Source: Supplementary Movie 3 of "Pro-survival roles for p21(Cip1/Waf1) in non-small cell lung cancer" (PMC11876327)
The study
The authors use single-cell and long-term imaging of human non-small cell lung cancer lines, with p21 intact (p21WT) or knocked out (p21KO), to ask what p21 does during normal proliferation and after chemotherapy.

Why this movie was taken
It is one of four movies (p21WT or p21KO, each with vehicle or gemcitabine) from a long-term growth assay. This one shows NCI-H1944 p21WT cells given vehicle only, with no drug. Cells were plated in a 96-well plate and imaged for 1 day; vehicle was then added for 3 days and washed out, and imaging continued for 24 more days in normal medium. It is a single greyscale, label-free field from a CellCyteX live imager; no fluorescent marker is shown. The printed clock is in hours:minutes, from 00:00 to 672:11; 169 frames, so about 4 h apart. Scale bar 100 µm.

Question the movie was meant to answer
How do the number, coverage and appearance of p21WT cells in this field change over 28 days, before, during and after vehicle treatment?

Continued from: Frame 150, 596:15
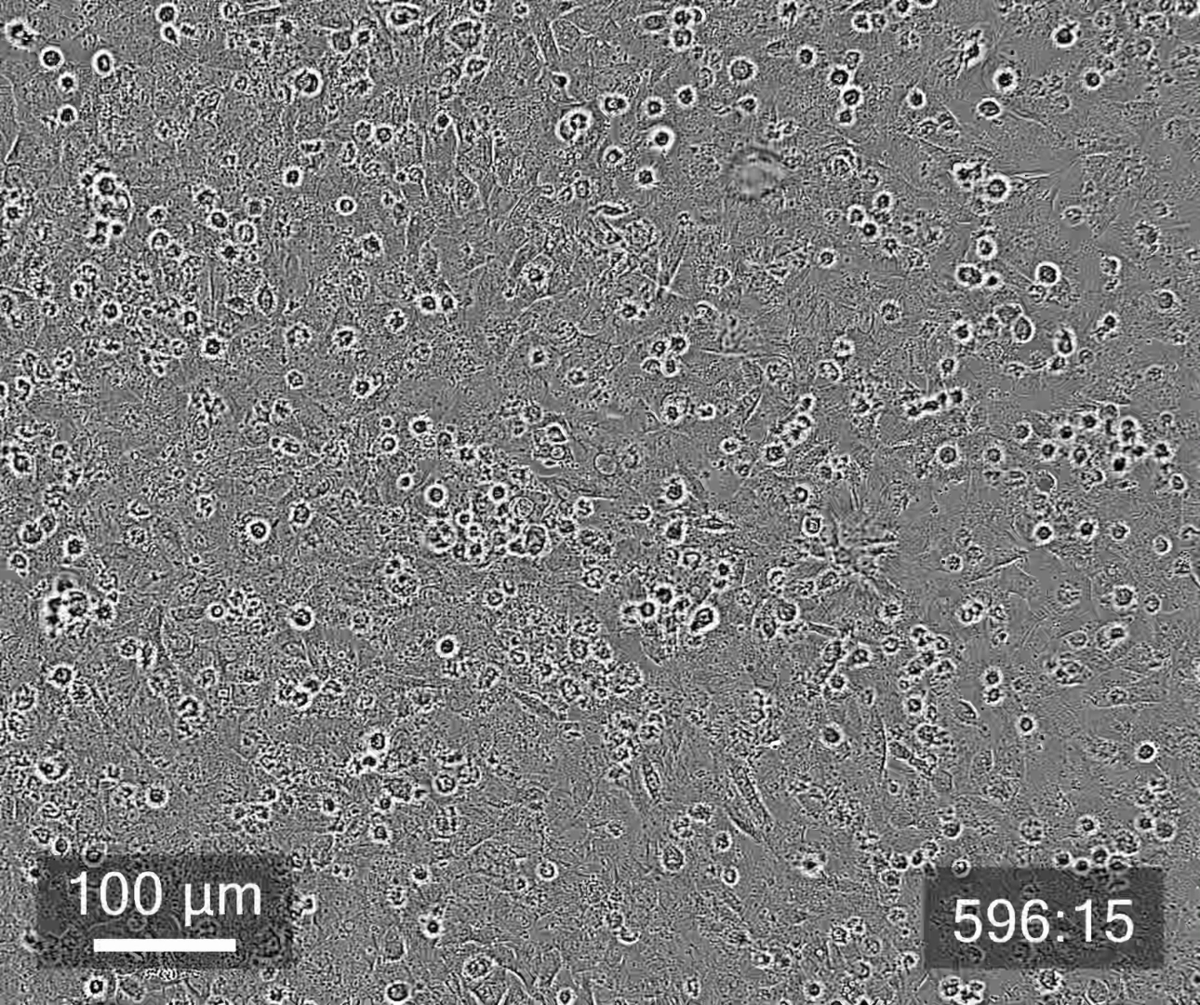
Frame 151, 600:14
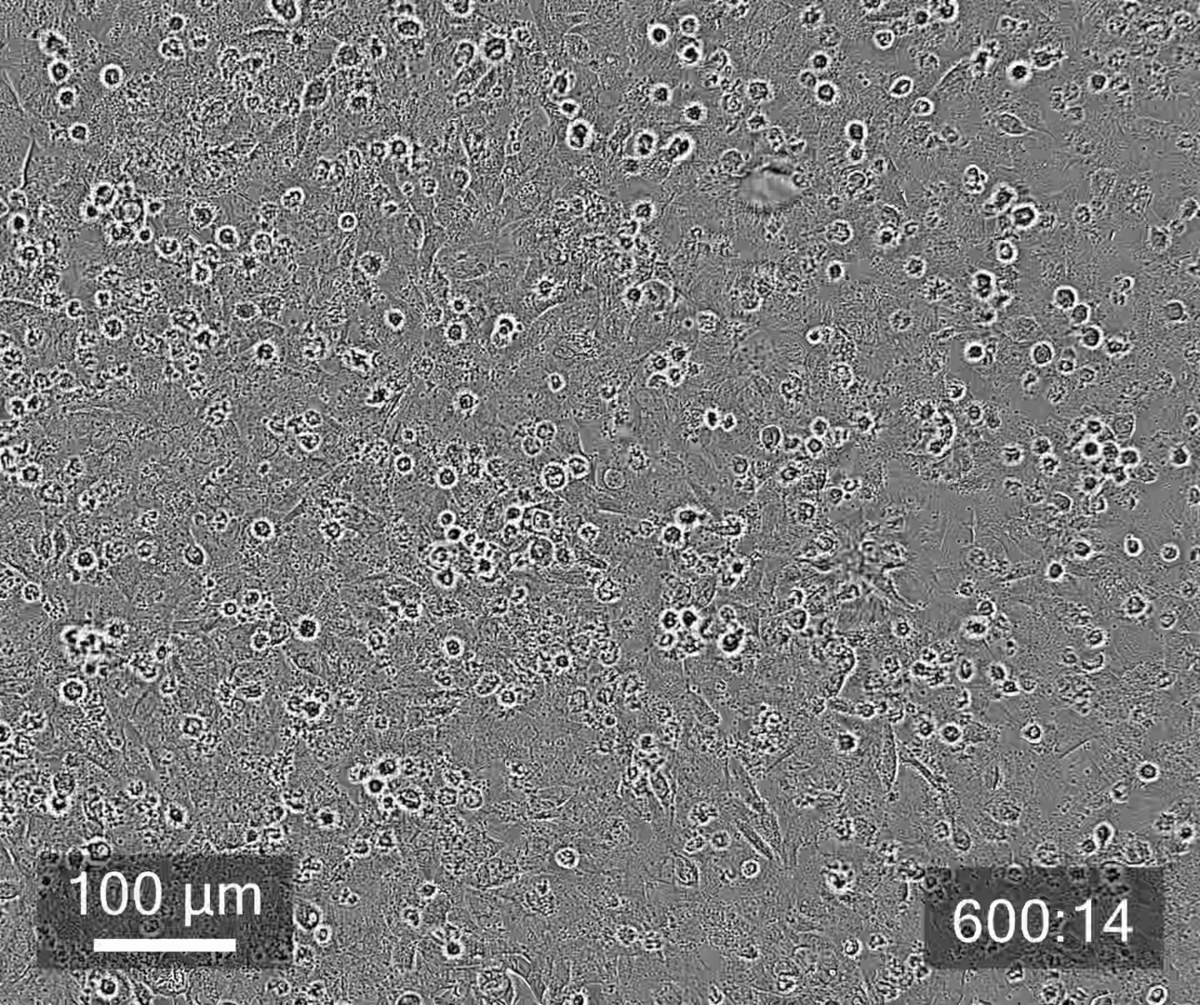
The population keeps its density and closed cover while weakly held cells go on regrouping on top of the sheet. Their number shows no clear change, but neighbouring groups go opposite ways. In the lower left, a small knot becomes a larger, looser cluster of several round cells, whereas near the lower right a chain of round cells breaks up. The stacked left-edge clump shifts slightly further than its neighbours and its cells are rearranged, so it is held together only loosely. Gathering and dispersal side by side fit drift and reversible sticking better than local division.

In the adherent layer, narrow cells stand out more. At the lower right, a thin edge beside a granular body is replaced by a distinct spindle cell next to a long, curved one, and lens-shaped cells appear near the upper right. These cells may be elongating or migrating, but a slight focus change could also sharpen their outlines. The star-shaped group persists, so its attachment is stable. No convincing division is visible.

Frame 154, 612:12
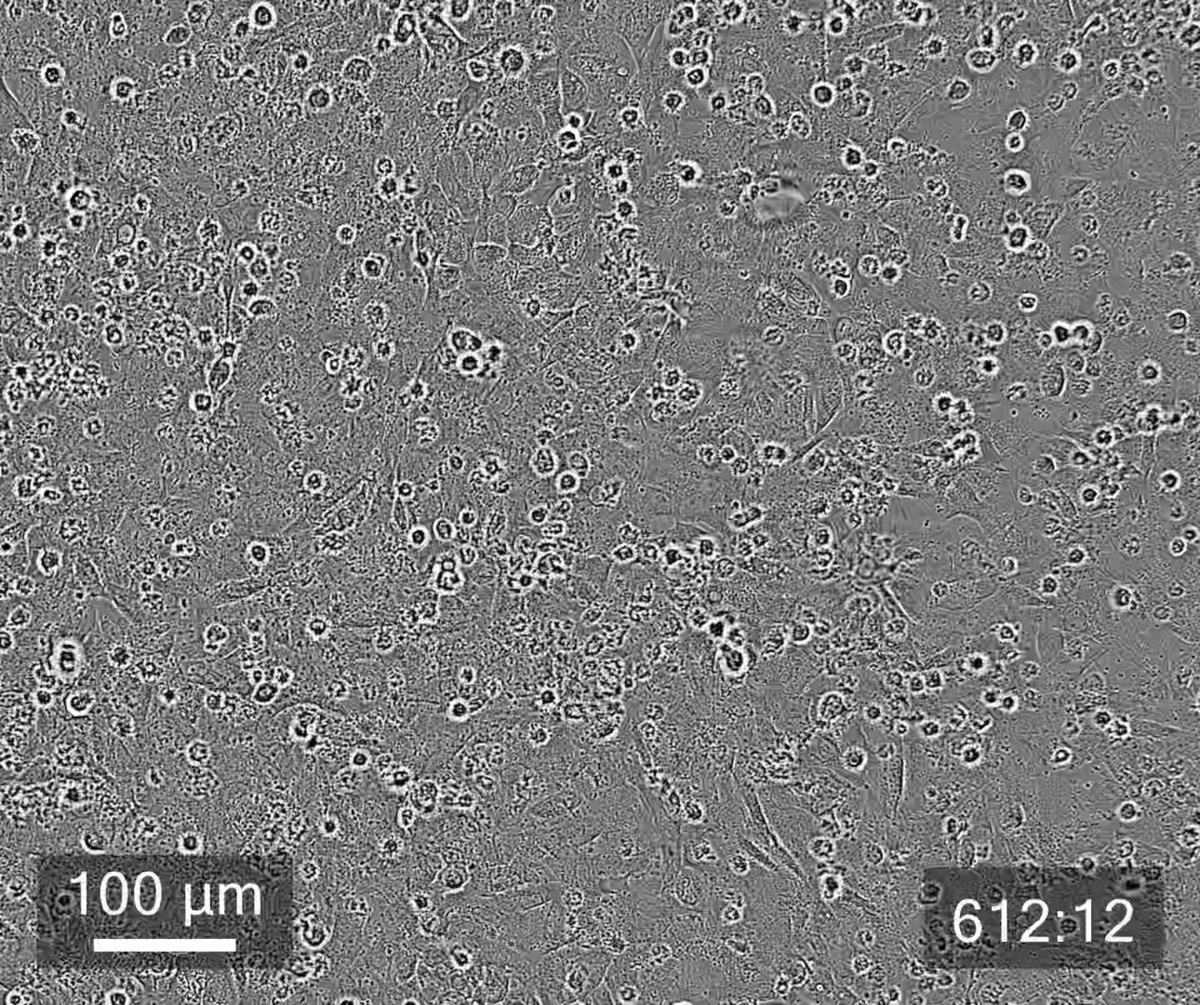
The population stays dense and closed while its loose layer keeps reshuffling, now with several long-lived clumps coming apart. The left-edge clump shrinks from a stack of several cells to a compact body of one or two by 612:12, the upper-left clump largely disperses, and the dense central group loosens. Meanwhile a tight cluster of a few cells forms above that group by 608:14 and persists. Round cells show no clear overall change, so most were probably redistributed, although some may have broken down or floated off. Such exchange supports weak, reversible sticking.

The adherent layer also remodels. At the lower right, the long curved cell is no longer distinct by 608:14, while the spindle beside it remains, so the first has probably retracted, flattened or been overlain. The star-shaped group loses much of its radial outline, leaving a straight process; its attachment is therefore less stable than I suggested, unless overlying cells hide it. No convincing division is visible.

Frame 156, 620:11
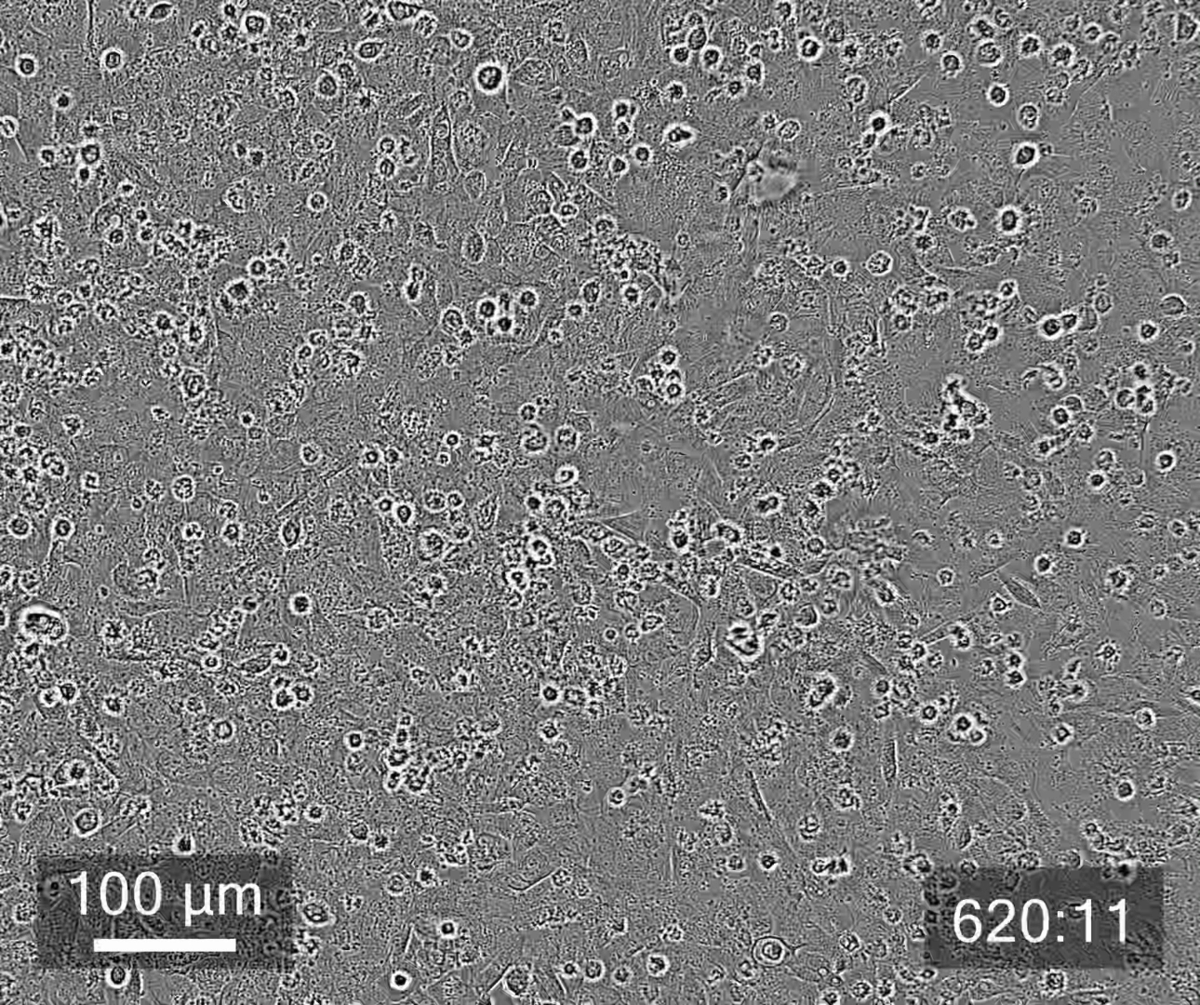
The population stays dense and closed, and its weakly held upper layer keeps exchanging partners with no clear change in round-cell number. The tight cluster above the central group strings out into a short chain by 616:11, and a compact group sits nearby at 620:11. If these are the same cells, that is reversible sticking; the cluster was less stable than I implied. Right of centre, loose neighbours gather into a stacked clump, while the left-edge body persists as one large, ragged-edged oval, too long-lived to be an ordinary mitosis.

The adherent layer remodels unevenly. At the lower right, the long spindle shrinks to a thinner, fainter outline, probably retracting or flattening, while a neighbouring spindle keeps its shape. A lens-shaped cell becomes distinct right of the star-shaped group by 620:11, though focus may contribute.

Near the lower edge, a smooth cell with a concentric inner ring persists from 616:11 to 620:11, perhaps vacuolated or containing an engulfed neighbour. Division remains unproven.

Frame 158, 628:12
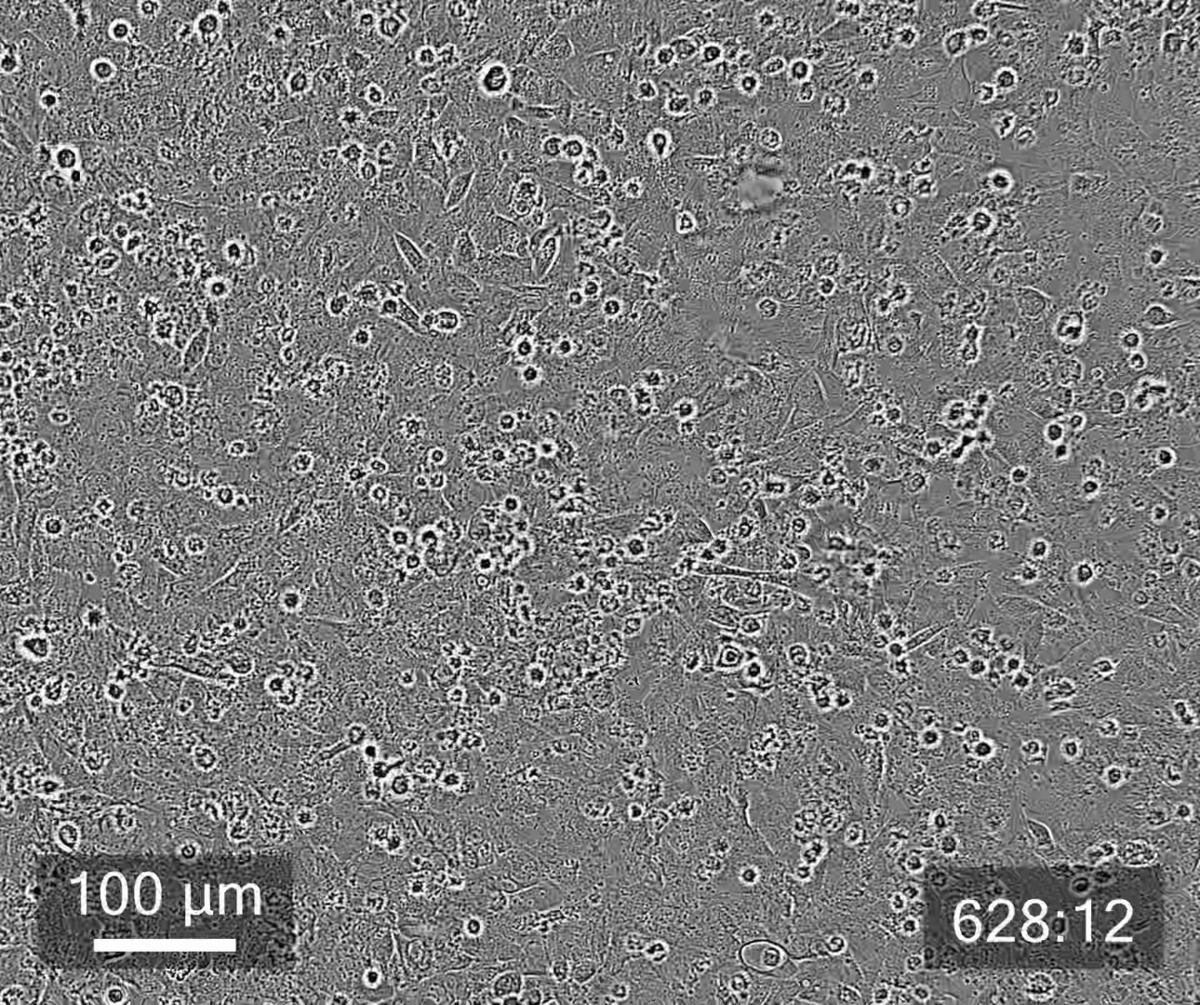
The population stays dense and closed, but its adherent cells are changing shape more visibly than before. In the upper sheet left of centre, a broad polygonal cell stands out at 624:11, and by 628:12 several narrow, lens-shaped cells lie in that region. Spread cells have probably drawn in or elongated, although cells could also have moved and focus could sharpen their edges. The spindle at the lower right that had kept its shape is now a thin outline partly covered by a round cell.

The ringed cell near the lower edge becomes oval and ends in a long process reaching a round neighbour, so it is probably anchored and remodelling. Its inner ring could still be a nucleus, vacuole or engulfed cell.

Round cells show no clear change in number. The left-edge body looks like a lumpy clump at 624:11 and a smaller remnant at 628:12, so my "one large oval" was probably several cells. The stacked clump right of centre rearranges but persists. No convincing division is visible.

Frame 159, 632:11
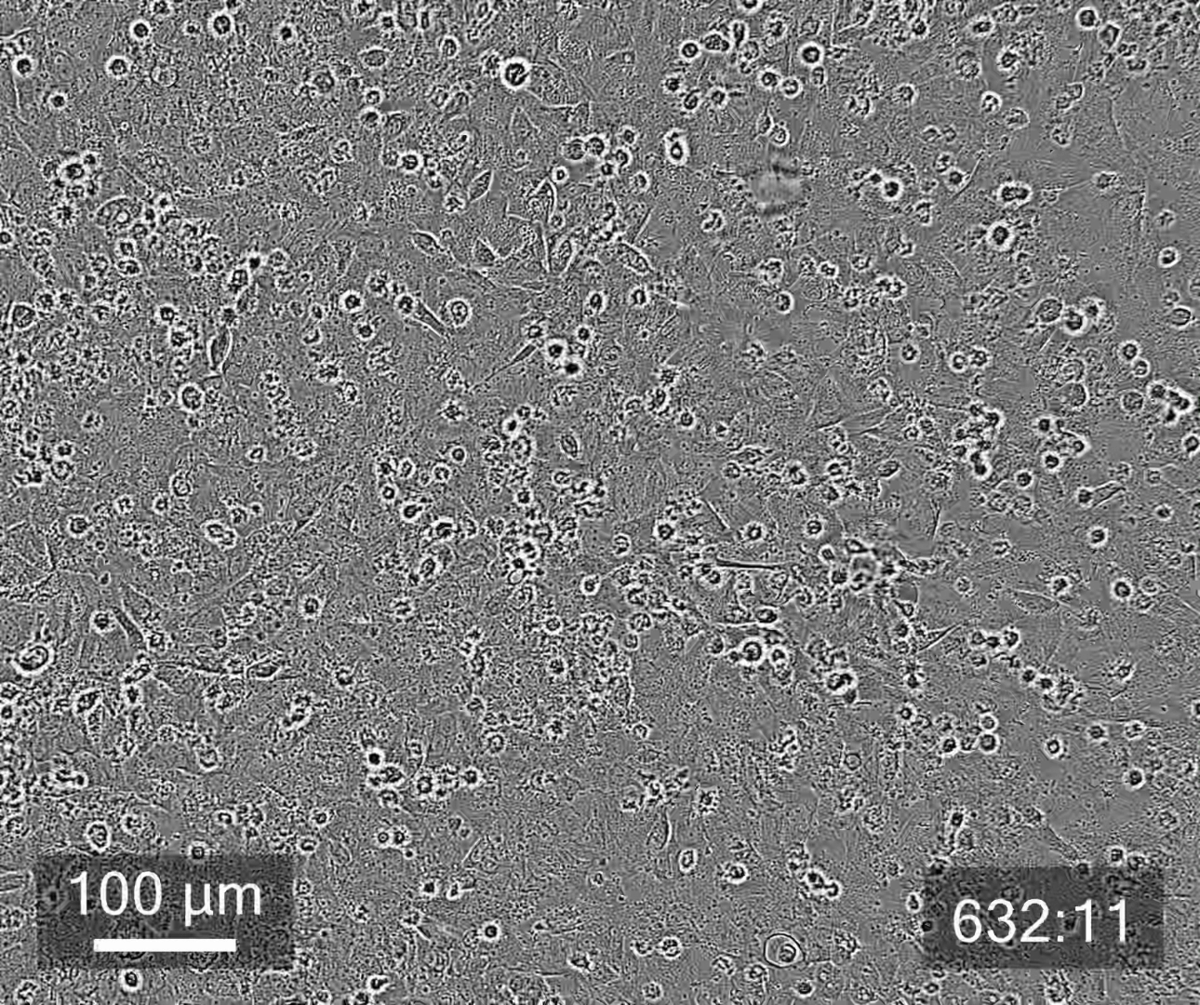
The adherent cells keep narrowing while the sheet stays closed and dense. In the upper sheet left of centre, the lens-shaped cells seen at 628:12 persist. A fainter one among them is now sharply outlined, and further narrow cells stand out beside it and near the central group. Their persistence makes the focus explanation less likely. Spread cells are probably drawing in or elongating to move between neighbours, though cells uncovered by the shifting loose layer could look the same. The scan itself is offset slightly, so displacement shared by all cells is not migration.

Remodelling runs the other way at the lower right, where a crisp spindle gives way to a faint, granular one, probably flattened or overlain. The ringed cell near the lower edge becomes rounder, and its long process is no longer distinct, so that anchorage was probably temporary. Its granular inner body favours a nucleus or engulfed cell over an empty vacuole.

Round cells regroup without clear change in number, and no convincing division is visible.

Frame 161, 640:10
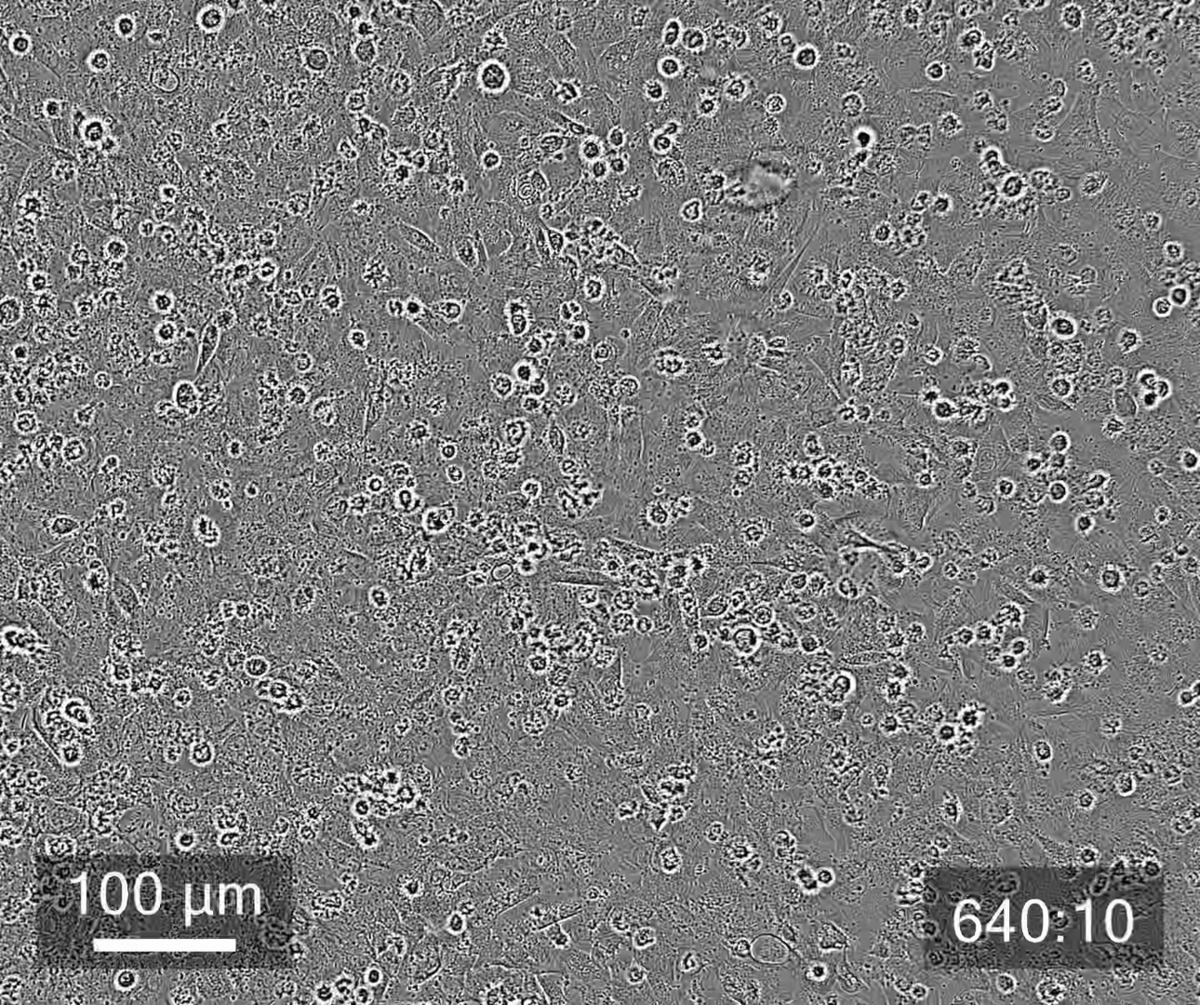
The population stays dense and closed, with no clear change in round-cell number, while loose cells keep regrouping over a remodelling sheet. In the lower left, a loose chain gathers by 636:11 into a compact, ragged clump at 640:10. Right of centre, the stacked clump comes apart into a short chain and scattered cells. Opposite outcomes again favour drift and reversible sticking.

The star-shaped group's crossing processes are exposed again as round cells over it clear. Its fading at 612:12 was therefore probably concealment, and its attachment is more stable than I then suggested.

Among adherent cells, the left spindle and some lens-shaped cells in the upper sheet persist, but others there are no longer distinct, so narrowing is not progressing uniformly. Narrow cells become distinct beneath the central group, perhaps elongating or uncovered.

The ringed cell near the lower edge becomes a larger, paler oval without its distinct inner body. It may be flattening or swelling, which weakens my case against a vacuole. No convincing division is visible.

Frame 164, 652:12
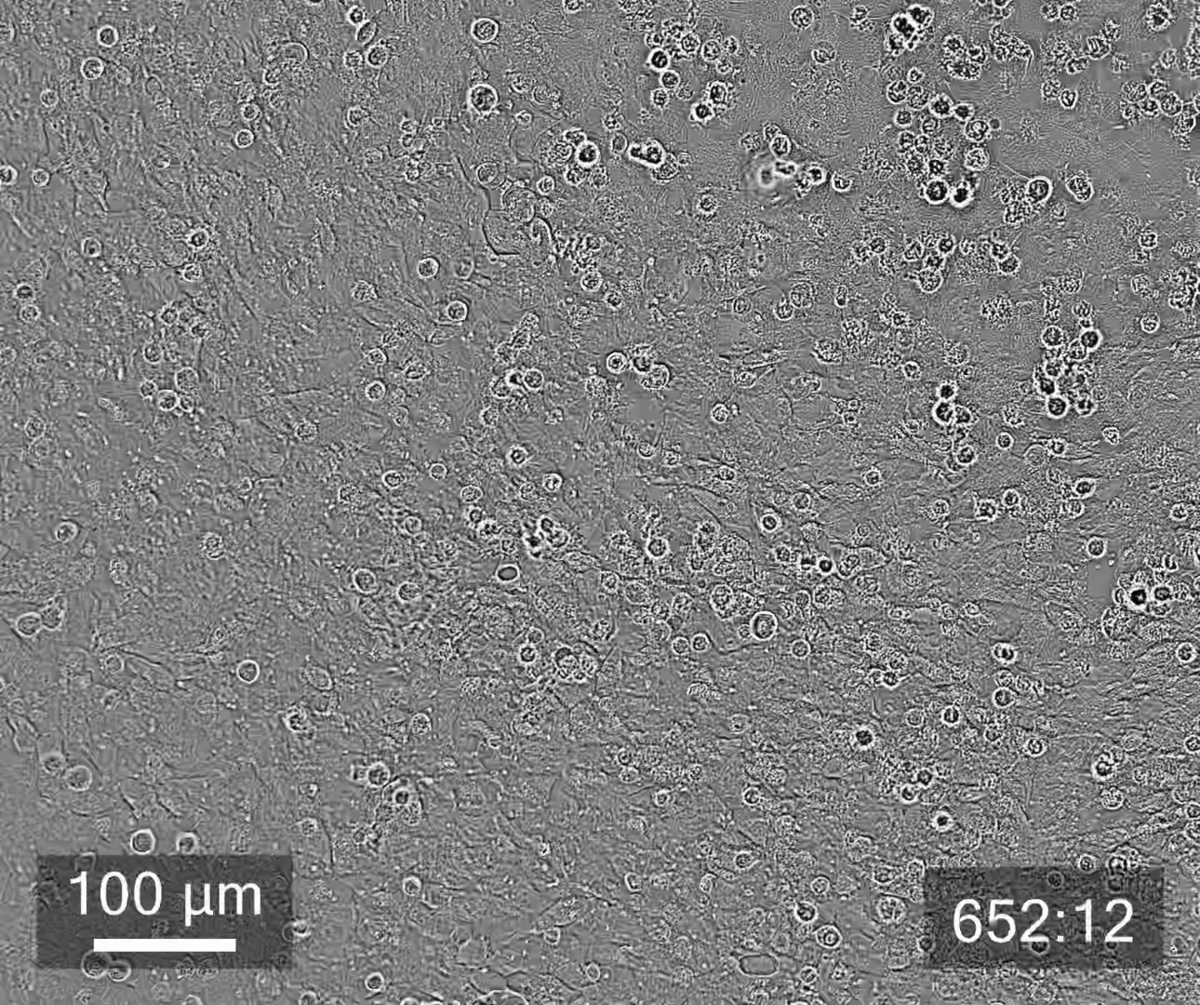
The sheet keeps its cover, but by 652:12 its loose upper layer is abruptly redistributed and probably reduced. Until 648:10 the round cells only regroup at high density. By 652:12 few conspicuous ones remain over the left half, while new clusters crowd the upper right, where cells were sparser. Tilted or shifted focus may explain the weak halos at left, but not the new clusters. Fluid flow, perhaps a medium change, probably swept weakly held cells aside and removed some, though the clock shows no clear slip.

Firmly anchored structures stay put: a large round cell near the centre and a small oval clear body keep their places for the full 12 h. The large cell's persistence argues against ordinary mitosis.

Fine, roughly aligned lines now cross most of the sheet without obvious gaps, suggesting thin, wrinkled or stretched cells, although focus exaggerates them. The star-shaped group and most spindles are no longer distinct, so their fate is unclear. Nothing indicates a division burst.

